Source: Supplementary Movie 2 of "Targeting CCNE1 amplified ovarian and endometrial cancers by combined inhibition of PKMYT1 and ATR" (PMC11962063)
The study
The authors treat cultured cells with normal or raised cyclin E1 with RP-6306, an inhibitor of the CDK1-regulating kinase PKMYT1, and RP-3500, an inhibitor of the checkpoint kinase ATR, alone or together, and follow the cell cycle.

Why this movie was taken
It is one of six time-lapse conditions. It shows human immortalised fallopian tube cells, FT282-hTERT TP53 R175H, called wild type because they do not overexpress CCNE1, treated with 125 nM RP-6306 plus 25 nM RP-3500. Single panel, greyscale: a PCNA chromobody fused to TagRFP, which marks nuclei; bright puncta within a nucleus mark active DNA replication (S phase). Confocal, 20x objective, one field every 10 min for 47 h. No clock or scale bar is seen in the two frames checked; the methods give 1.244 µm per pixel, but the movie may have been resized. The file may contain repeated frames.

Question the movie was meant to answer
How do individual cells without CCNE1 overexpression pass through DNA replication and mitosis while exposed to both drugs?

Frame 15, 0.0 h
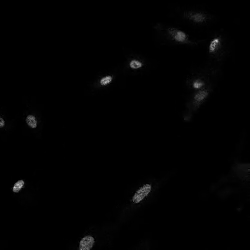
These fallopian tube epithelial cells, immortalised with hTERT and carrying p53 R175H, which impairs the p53-dependent G1 checkpoint, are cycling out of step with one another. In each nucleus the chromobody binds endogenous PCNA, the sliding clamp that tethers DNA polymerase. Clamps gathered at replication sites give puncta in S phase, whereas unloaded PCNA leaves a smoother nucleus in G1 and G2. At mitosis, nuclear envelope breakdown would spill the probe through the cell.

Normally ATR, through CHK1, limits origin firing and holds back CDK1 while DNA is replicating, and PKMYT1 adds inhibitory phosphate to CDK1, mainly Thr14. RP-3500 and RP-6306 loosen both brakes. The test is whether cells without excess cyclin E1 still finish replication before dividing; WEE1, which also restrains CDK1, may help them.

All clearly resolved nuclei look intact, with no obvious mitotic figure. The long nucleus low in the field and the large one at the bottom edge are finely granular, so probably in S phase. Several smaller nuclei show coarse signal around dark, probably nucleolar, gaps, and their phase is uncertain from one frame. A smoother nucleus with probe in its cytoplasm is probably outside S phase, although focus could blur puncta. No drug effect can be judged yet. At one image per 10 min, repeated frames make phase lengths read from this clock about 17% too long.

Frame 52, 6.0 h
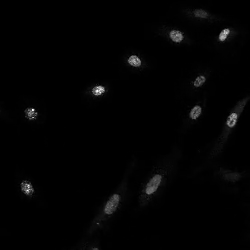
Two cells complete the visible replication programme and leave S phase with their nuclei intact. The two large nuclei low in the field go from fine granules to coarse, bright PCNA foci by about 3 to 4 h. One has nearly cleared its foci by 5 h, while its neighbour keeps a few, including one large spot, until both are smooth at 6 h. This order fits early S, late S when clustered heterochromatin replicates, then clamp unloading in G2. The earlier S-phase call holds, although smooth PCNA cannot exclude small unreplicated regions.

The two leftmost nuclei now follow, developing coarse foci from about 5 h, so they were probably already in early S beforehand. A third, nearer the centre, has brighter patches and may be next.

I see no mitotic figure or spill of probe from a broken nucleus. Despite both drugs, CDK1 has not visibly forced these replicating cells into mitosis, perhaps because WEE1 still restrains it.

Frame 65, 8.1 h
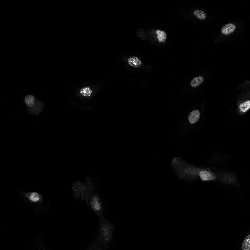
The three cells that cleared their replication foci first now divide, so both drugs still permit S phase and then mitosis, in that order. One large smooth-nucleus cell is intact at 6.7 h and a pair of touching daughters by 7.2 h. The other rounds up with probe filling it at 7.5 h, as expected once the envelope breaks down, then splits by 7.8 h. Mitosis therefore takes well under an hour, with no sign of a prolonged arrest. The daughters spread, with signal returning to at least some nuclei, though unevenly, perhaps through focus.

The upper of the two leftmost cells loses its foci by about 7 h, rounds up, and is two unequal bodies at 8.1 h, probably newly separated daughters. Such a short gap after replication fits CDK1 released from PKMYT1 and ATR restraint, but an untreated control is needed.

Its lower neighbour also loses discrete foci, but its phase is unclear. The central nucleus now carries coarse late-S foci, with the next probably following. Smooth PCNA still cannot rule out under-replicated DNA.

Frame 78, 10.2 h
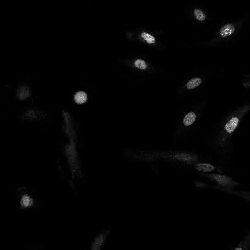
Two more cells go from finished replication to mitosis after a short gap, strengthening the evidence for a brief G2 under both inhibitors. The central cell clears its late-S PCNA foci by 8.5 h, and its nucleus then shrinks to a small, bright core by 9.3 h, probably as the cell rounds and its chromatin condenses. At 9.9 h the probe fills a round cell, as expected after envelope breakdown, only about 1.5 h after the foci vanished. It is still round and undivided at 10.2 h.

The lower-left cell, whose phase was unclear, was evidently in G2: its nucleus is intact at 8.9 h, probe fills a sphere from 9.1 to 9.4 h, and it is two touching bodies at 9.8 h, so it divides quickly. From 9.9 h only one bright body shows, beside a dim patch of cytoplasm; the daughters are probably stacked, one of them out of focus.

The cell next in line keeps strong foci until 9.8 h, then smooths by 10.2 h, while the upper-right nucleus shifts from fine to coarse foci, so replication still progresses in order. The earlier daughters flatten, with dim probe. Faster CDK1 activation is plausible, but needs the untreated comparison.

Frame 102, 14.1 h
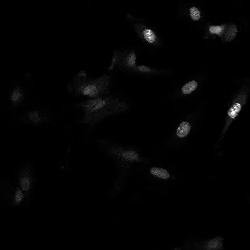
Under both drugs, cells still finish replication and then divide, and G2 stays brief. The upper-right cell shows this best: its late-S PCNA foci are strong at 12.0 h, fading at 12.2 h and gone by 12.4 h, its nucleus is still intact at 12.8 h, and the cell is a sphere at 13.0 h and two touching bodies at 13.7 h. Rounding therefore follows the last visible foci by about 0.8 h, consistent with weakened restraint of CDK1, though not proof of it. The cell next in line rounds by 11.1 h, about an hour after its foci went, and has two spreading daughters by 14.1 h; the central cell is in two lobes by 10.7 h.

The lower-left daughters resolve into two adjacent nuclei.

The upper-centre cell and the migrating cell at the right develop coarse foci, entering late S with nuclei intact. The two nuclei between them barely progress, although the lower enlarges and gains a few small foci, perhaps in S phase. I see no cell enter mitosis with foci still present.

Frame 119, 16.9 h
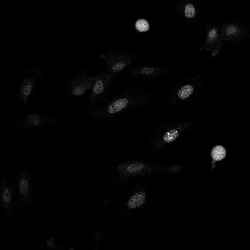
Two more cells go from late S to mitosis, and their G2 now looks very short. The migrating cell on the right keeps coarse PCNA foci until 15.6 h, has lost them by 15.9 h, keeps an intact nucleus to 16.8 h, and is a probe-filled sphere with a short trailing process at 16.9 h. The upper-centre cell leaves even less time: its foci are strong at 15.9 h and a few remain at 16.3 h, but the nucleus is smooth and intact at 16.6 h, compact and bright at 16.8 h, and gone into a sphere by 16.9 h. The visible order of clamp unloading, probable condensation and envelope breakdown is therefore kept, but squeezed into about 0.7 h, as weak restraint of CDK1 would allow. I cannot exclude entry with some DNA unreplicated.

The lower of the two nuclei between them was indeed in S phase: it gains coarse foci by about 15 h and keeps them, while its upper neighbour barely changes. The upper-right daughters spread with separate nuclei, but a faint extra patch beside one could be a cytoplasmic lobe or a fragment. Several earlier daughters now show clearer intact nuclei, consistent with G1 and PCNA re-import.

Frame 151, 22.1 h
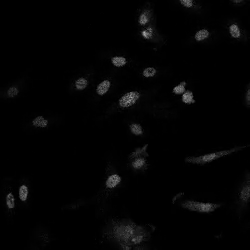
Cells are still passing from late S to mitosis with only a short visible G2. The lower of the two nuclei I have been following has strong PCNA foci at 16.9 h and has nearly lost them by 17.1 h; by 17.7 h it is a compact bright core in a halo of probe, probe fills a sphere at 17.9 h, and the cell splits by 18.2 h, leaving what appear to be two daughters. Clamp unloading, probable condensation and envelope breakdown thus follow in order within about an hour, as weak CDK1 restraint would predict. Its upper neighbour, which I called unchanging, was probably in early S: its foci coarsen until 20.5 h, are gone by 21.1 h, and after a sphere at 21.8 h two blebby daughters sit there at 22.1 h. A nucleus at the top edge also passes through coarse foci from about 18 h and clears them by 21.8 h.

The two cells round at 16.9 h also divide. The right-hand daughters separate yet keep cytoplasmic probe. The upper-centre cell splits at 17.6 h, but its daughters stay stacked in a shared halo until about 21 h, and one is bright and uneven, possibly abnormal. Most earlier daughters regain crisp nuclear PCNA, and the faint extra patch upper right has gone, favouring a cytoplasmic lobe. The crowded cells at the bottom cannot be resolved.

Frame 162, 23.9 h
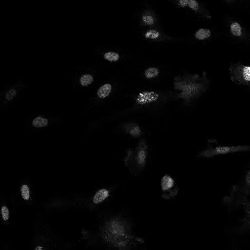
Most daughters are in interphase, and one cell is well into S phase under both drugs. The large central nucleus turns from fine granules into strong, coarse PCNA foci by 23.9 h, so replication is moving toward its later pattern despite ATR inhibition.

A cell at the top edge divides: the nucleus that cleared its foci by 21.8 h gives way to a probe-filled sphere at 23.4 h, and two daughters sit there at 23.6 h and then spread. Its G2, nearly 2 h, is one of the longer ones here.

Recovery from mitosis is uneven. The two blebby daughters press together at 22.4 h, then flatten into one diffuse patch with no clear nucleus by 23.9 h. They may be overlapping or out of focus, but failed cytokinesis or poor nuclear reassembly is possible. Of the right-hand daughters, one stays long and migratory, while its sister retracts to a compact sphere at 23.6 h and has a cytoplasmic lobe at 23.9 h; this could be motility or early stress, and I see no division. The uneven upper-centre daughter still has bright patches, perhaps from retained PCNA or abnormal chromatin.

Many older daughters keep smooth, intact nuclei.

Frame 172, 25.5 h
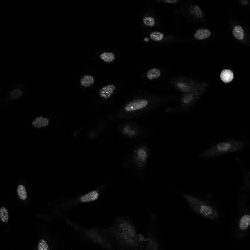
Under both drugs replication still runs to completion, but one nucleus now carries probable damage left from its last mitosis. The uneven upper-centre daughter shows a small PCNA-positive bud at its edge at 24.4 h, which is a separate round body by 24.6 h and persists beside a smoother nucleus. It is probably a micronucleus: a lagging chromosome or fragment in its own import-competent envelope. Its mother broke down her envelope within about 0.7 h of losing her foci, so mitosis with under-replicated DNA is a plausible cause, but not proven.

The large central nucleus loses most coarse foci between 24.7 and 25.0 h, with one strong spot left at 25.5 h, so it is finishing late S. A bright cell from the right edge retracts, and probe fills a smooth sphere by 25.5 h, probably mitosis, though death is possible. One central-left nucleus turns granular, probably entering S.

The diffuse patch resolves into two faint nuclei, weakening my concern about poor nuclear reassembly; cytokinesis remains uncertain. The compact right-hand sister re-spreads, favouring motility over early death.

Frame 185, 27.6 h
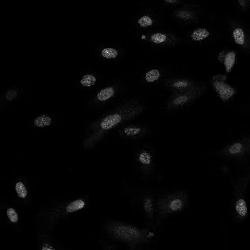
Both drugs still let a cell finish mitosis: the bright sphere near the right edge is not dying but dividing. It elongates at 25.9 h, soon after filling with probe, then from 26.0 to 26.8 h shows one bright body with a dimmer partner that shifts around it, probably daughters stacked at different depths. Two bodies lie in line at 27.3 h, are joined by a thin neck at 27.5 h and are apart and spreading by 27.6 h. Cytokinesis probably began early with the daughters overlapping, so I cannot call this a delay. Their lobes are probably cortical blebs of mitotic exit.

The granular central-left nucleus was already within S phase, not just entering it as I suggested. Its PCNA foci become coarse by 25.9 h and vanish between 27.3 and 27.6 h, so late replication completes and clamps unload.

The large central cell keeps one dwindling focus until about 26.5 h, yet its nucleus is intact at 27.6 h. Its G2 is thus at least about 1 h, and CDK1 activation is not always immediate.

The probable micronucleus persists. The two faint nuclei sharpen but share a haze of probe, so binucleation remains possible.

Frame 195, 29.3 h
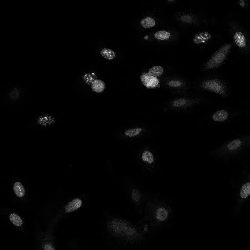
Two cells with no remaining replication foci enter mitosis under both drugs. The large central cell loses its nuclear boundary by 28.0 h, letting probe fill the cell before it has rounded, about 1.5 h after its last focus faded. It is a sphere at 28.3 h, elongates at 28.5 h and is deeply lobed by 28.6 h, so it probably divides within about 0.6 h of envelope breakdown. At 28.9 and 29.3 h its lobes overlap each other and a neighbouring nucleus, so daughters cannot be counted. The central-left cell, probably the one that cleared its foci by 27.6 h, has a compact bright core in a halo at 28.8 h and is a uniform sphere by 28.9 h, as if its nucleus condensed just before the envelope opened.

At least four other nuclei, two on the left and two near the upper right, brighten into coarse PCNA foci, reaching later S phase. Some are probably earlier daughters in a second cycle.

The newly divided right-hand pair loses its lobes and spreads, supporting cortical blebbing, though probe remains diffuse. The micronucleus persists. The two faint nuclei move apart with less shared haze, weakening the binucleation idea.

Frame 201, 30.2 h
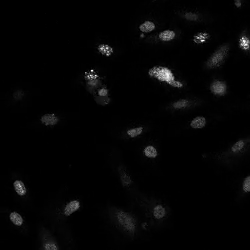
The central-left cell completes a quick division, while the large central cell's probable daughters are slow to spread. The central-left sphere pinches into two lobes by 29.6 h, and its daughters part by 29.8 h, less than an hour after it first filled with probe. By 30.2 h the lower daughter holds a compact bright body in dim cytoplasm, as expected if a new envelope is re-importing PCNA.

The large central cell, deeply lobed at 28.6 h, is a tight bright mass at 29.4 h, shows two lobes again at 29.8 h, and by 30.2 h lies between and over two neighbouring nuclei, which makes it look elongated. This fits two rounded daughters stacked on each other rather than a prolonged mitosis, though overlap hides whether cytokinesis finished.

The leftmost replicating nucleus loses its coarse foci between 29.8 and 30.2 h, probably entering G2, while four others keep theirs. One recently divided right-hand daughter rounds, perhaps transiently. Its sister's probe remains diffuse. The micronucleus persists.

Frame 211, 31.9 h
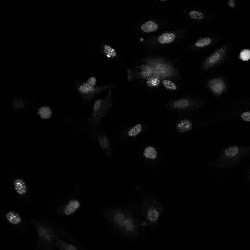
The large central cell's probable daughters finally re-spread. The bright mass stays compact until about 31.1 h, some 2.5 h after it became lobed, then flattens into a broad, diffuse sheet by 31.9 h. Re-spreading argues against early death; slow re-adhesion of stacked daughters is likeliest, but failed cytokinesis remains possible until nuclei can be counted. As it flattens it uncovers a neighbour's nucleus with coarse PCNA foci, so the granular end of the earlier mass was probably a separate replicating cell.

G2 varies between cells. The lower of the two upper-left replicating cells loses most foci by 30.7 h, is round by 31.4 h and two-lobed by 31.7 h. The right-edge cell has coarse foci until 31.1 h, is smooth at 31.4 h, compact in a halo at 31.7 h and a uniform sphere at 31.9 h, so replication ends less than an hour before envelope breakdown. The leftmost cell takes longer: most foci are gone by 30.2 h, and it fills with probe only at 31.6 h. The upper-right nucleus clears its foci by 31.4 h and stays intact. A bottom-edge cell rounds and splits normally.

Two lower-left nuclei grow more punctate, probably advancing through S. The micronucleus persists.

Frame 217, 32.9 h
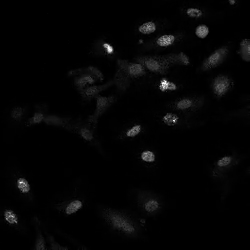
The large central cell did form two nuclei: its diffuse sheet resolves by 32.7 h into two faint, adjacent nuclei in cytoplasm spreading opposite ways. Together with its early lobing this fits a division of ordinary speed followed by slow spreading of the daughters, although binucleation is not excluded.

Three other cells leave mitosis. The leftmost splits by 32.0 h, the upper-left two-lobed cell spreads into two faint nuclei, and the right-edge cell re-spreads, its daughters uncounted. The upper-right nucleus shows a halo at 32.5 h and is a probe-filled sphere at 32.7 h, about 1.3 h after its foci cleared, another short G2.

The upper of the upper-left replicating cells is more worrying. Its PCNA foci vanish between 32.0 and 32.4 h, then the nucleus shrinks to an intensely bright, irregular body in faint cytoplasm by 32.9 h. Weakly restrained CDK1 may be condensing chromatin almost directly after S phase, as compact bright nuclei preceded rounding in earlier cells, but death by nuclear condensation is possible.

The uncovered central nucleus becomes a ragged cluster of very bright foci, so it is in late S or beginning to condense. Other nuclei advance through S; the micronucleus persists.

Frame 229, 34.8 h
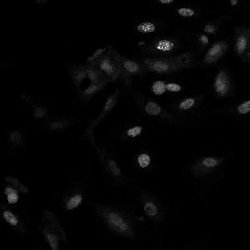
Both worrying cells from the last note were entering mitosis, so death by nuclear condensation now looks wrong for the upper-left one. Its bright, irregular nucleus gives way to a probe-filled sphere by 33.2 h, about an hour after its foci vanished. It is two-lobed by 33.8 h and spreading by 34.8 h, its daughters hard to separate from neighbours.

The central ragged cluster keeps PCNA foci until 33.2 h, shrinks to a compact bright body by 33.5 h, then fills the cell by 34.5 h. The upper of the two lower-left cells is faster still: patchy at 33.2 h, smooth at 33.5 h, a sphere by 33.8 h, dividing by 34.5 h. This near-absence of G2 fits CDK1 with little restraint, but does not show under-replication.

Other cells still pause: the nucleus below the central pair clears its foci by 33.8 h and stays intact. The other lower-left nucleus clears by 34.5 h. The upper-right sphere splits cleanly, two upper nuclei develop coarser foci, and the micronucleus persists, dim and without resolvable foci.

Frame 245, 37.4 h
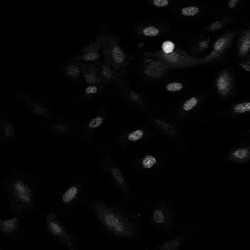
Cells with both brakes inhibited still separate replication from mitosis, but only briefly. The brighter of the two upper nuclei keeps late-S PCNA foci until 36.4 h. It is mostly smooth at 36.6 h, compact and bright at 36.9 h, and an intense probe-filled sphere by 37.4 h, so loss of foci, probable condensation and envelope breakdown fit within about 1 h. Its neighbour clears most foci over nearly the same period but keeps one spot to 37.2 h, and its nucleus is still intact at 37.4 h.

The nucleus below the central pair ends its pause about 1.3 h after clearing its foci: its boundary is lost at 35.0 h while the cell is still spread, probe fills an angular cell at 35.3 h, and by 35.6 h two daughters sit beside those of the central sphere. All four then spread and dim, so nuclear recovery cannot be judged. The remaining lower-left cell rounds by 35.3 h and becomes multilobed by 36.1 h, probably dividing, though one daughter may have left the field.

The round nucleus low in the centre gains coarse foci, moving towards late S, so ATR inhibition still permits this progression. The micronucleus persists.

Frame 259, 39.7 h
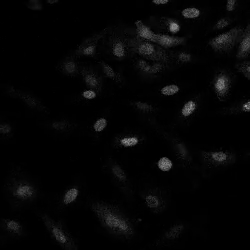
Two cells cross from late S into mitosis with almost no G2. The round nucleus low in the centre keeps sharp PCNA foci through 38.5 h, with some still visible at 38.9 h. It is a compact bright core in a halo at 39.4 h, and probe fills the sphere by 39.7 h, so clamp unloading, probable condensation and envelope breakdown fit within about 0.8 h. That fits CDK1 freed from PKMYT1 and ATR, but under-replication remains unproven. The upper neighbour, intact at 37.4 h, is a sphere by 37.7 h. It has become a small compact body in dim cytoplasm by 39.7 h; its sister is not clearly resolved.

The intense sphere stays round until 38.2 h, blebs at 38.5 h and gives two daughters that spread in opposite directions by 39.7 h, still in contact.

Beneath them, a dim patch sharpens into one nucleus and, below it, a curved, lobed one or two touching nuclei, so abnormal segregation or binucleation is possible. The daughters' spreading hides the micronucleus.

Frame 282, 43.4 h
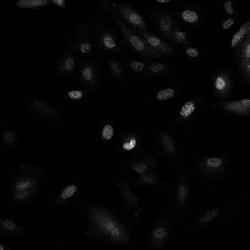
The low central sphere completes a quick mitosis: it is still round at 40.3 h, two-lobed at 41.0 h, and by 43.4 h its daughters show two faint nuclei. Replication barely finished before entry, yet division proceeded.

Other exits differ. The small compact upper daughter stays condensed until 42.8 h, about 5 h after its mother rounded, then flattens into a textured nucleus, so it was slow to re-spread rather than dying. The intense sphere's daughters regain clearer nuclear PCNA. The curved, lobed nucleus beneath them is now two separate nuclei, weakening my concern about abnormal segregation. The diffuse lower-left cell shows two stacked nuclei, possibly binucleate.

The central nucleus instead becomes notched by 41.6 h and a bright, bent body by 43.4 h, without filling the cell with probe. Condensation before mitosis, envelope deformation or early death are possible.

The right-edge cell, patchy at 39.7 h, is rounded at 42.8 h and probe-filled and elongated at 43.4 h, probably another mitosis. A nearby nucleus gains coarse foci, advancing through S.

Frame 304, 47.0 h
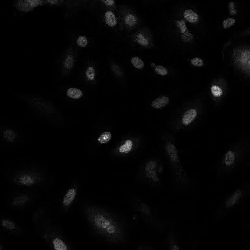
Replication still completes under both drugs, and no cell clearly enters a new mitosis. The right-of-centre nucleus shows a late-S sequence: its PCNA foci become coarse by 45.2 h, dwindle to one strong spot by 46.3 h and are gone at 47.0 h. Its nucleus stays intact, but it has been in G2 for at most 0.7 h, so the movie ends before its fate is clear.

The bent central nucleus becomes an oval, slightly notched nucleus again from about 45.2 h, so early death or condensation before mitosis now looks wrong; transient envelope deformation is likelier. Its neighbour gains several bright foci, probably moving towards late S.

A thin PCNA-positive strand beside one of two nuclei above the centre is followed by a small body next to the other. This could be a broken chromatin bridge, a new micronucleus or the earlier one reappearing. The low central sphere's daughters press together with a small extra patch, so missegregation is possible. The stacked lower-left nuclei separate, weakening binucleation. The right-edge mitosis cannot be scored.

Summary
PCNA clamps mark where DNA is being copied. Each replicating nucleus moves from fine granules to coarse late-S foci, then smooths as the clamps unload. CDK1 activation next drives rounding and envelope breakdown, which lets the probe fill the cell. ATR and PKMYT1 normally delay that step, and here both are inhibited.

The first S-phase cells finished replication by 6.0 h and divided by 7.2–7.8 h. Later cells repeated the order throughout, and late foci were still clearing at 46.3 h, so replication never visibly stopped. In 26 cells followed from last foci to envelope breakdown, the gap was about 0.8 h on average (median) and 0.3–1.7 h in range. These are real hours from the 10-min image interval; the clock times quoted here overstate elapsed time by about 17%. Most mitoses that could be followed ended in two daughters. Daughters often stayed compact and stacked before spreading, as in the large cell that lobed at 28.6 h and spread after 31.1 h. A probable micronucleus separated by 24.6 h. Many more nuclei occupied the field at the end, with no clear death.

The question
Cells without CCNE1 overexpression generally complete visible replication, pass through a short, variable G2 and divide while both drugs are present. The 6.0–7.8 h, 12.0–13.7 h and 38.9–43.4 h sequences show this best. No cell clearly keeps coarse foci through envelope breakdown, although some come close: near 16.9 h, and at 37.2–37.6 h, when one spot is still visible about 0.3 h before rounding.

In the paper's untreated movie of the same cells, 12 cells took about 2.6 h (1.4–3.7 h) over the same step, so the drug pair probably shortens G2 roughly threefold without abolishing it. This compares one field each and cannot say which drug acts. Earlier work found that most parental FT282 cells kept a clear G2 under RP-6306 alone, whereas most CCNE1-high cells entered mitosis before finishing replication (PMC9046089).

The movie therefore answers partly: it shows order and tolerance well, with occasional probable segregation errors (24.4–27.6 h) whose untreated rate I did not score. It cannot exclude under-replicated DNA or measure protection relative to high-CCNE1 cells. Those points need the other conditions and markers of DNA damage and premature mitosis.

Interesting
1. The probable micronucleus stays dim, without resolved foci, at 34.8 h while the nucleus beside it carries strong late-S foci. It may replicate late or poorly; delayed replication is reported for micronuclei in other cells (PMC8080619). Confidence is low to moderate, because focus and size limit detection. Higher-resolution imaging with EdU, lamin B1 and a DNA marker would test it.

2. The two upper-centre nuclei, daughters of the cell round at 16.9 h, share late-S patterns at 34.8 h and round by 37.4 and 37.6 h. Sisters may inherit similar CDK activity or licensing, giving a cycle of about 17–18 real hours from one rounding to the next. Confidence is moderate to good, since both nuclei can be followed from about 21 h. Tracking many pairs with a CDK2 sensor would test it.

3. One daughter of the cell round at 37.6 h stays compact until 42.8 h, while other daughters spread sooner. Untreated daughters also stay compact, one for about 2 h, so only the length is unusual. It could reflect slow CDK1-substrate dephosphorylation or poor adhesion. Confidence is low. A histone marker and a cyclin B1 reporter, with many untreated daughters timed, would separate these.

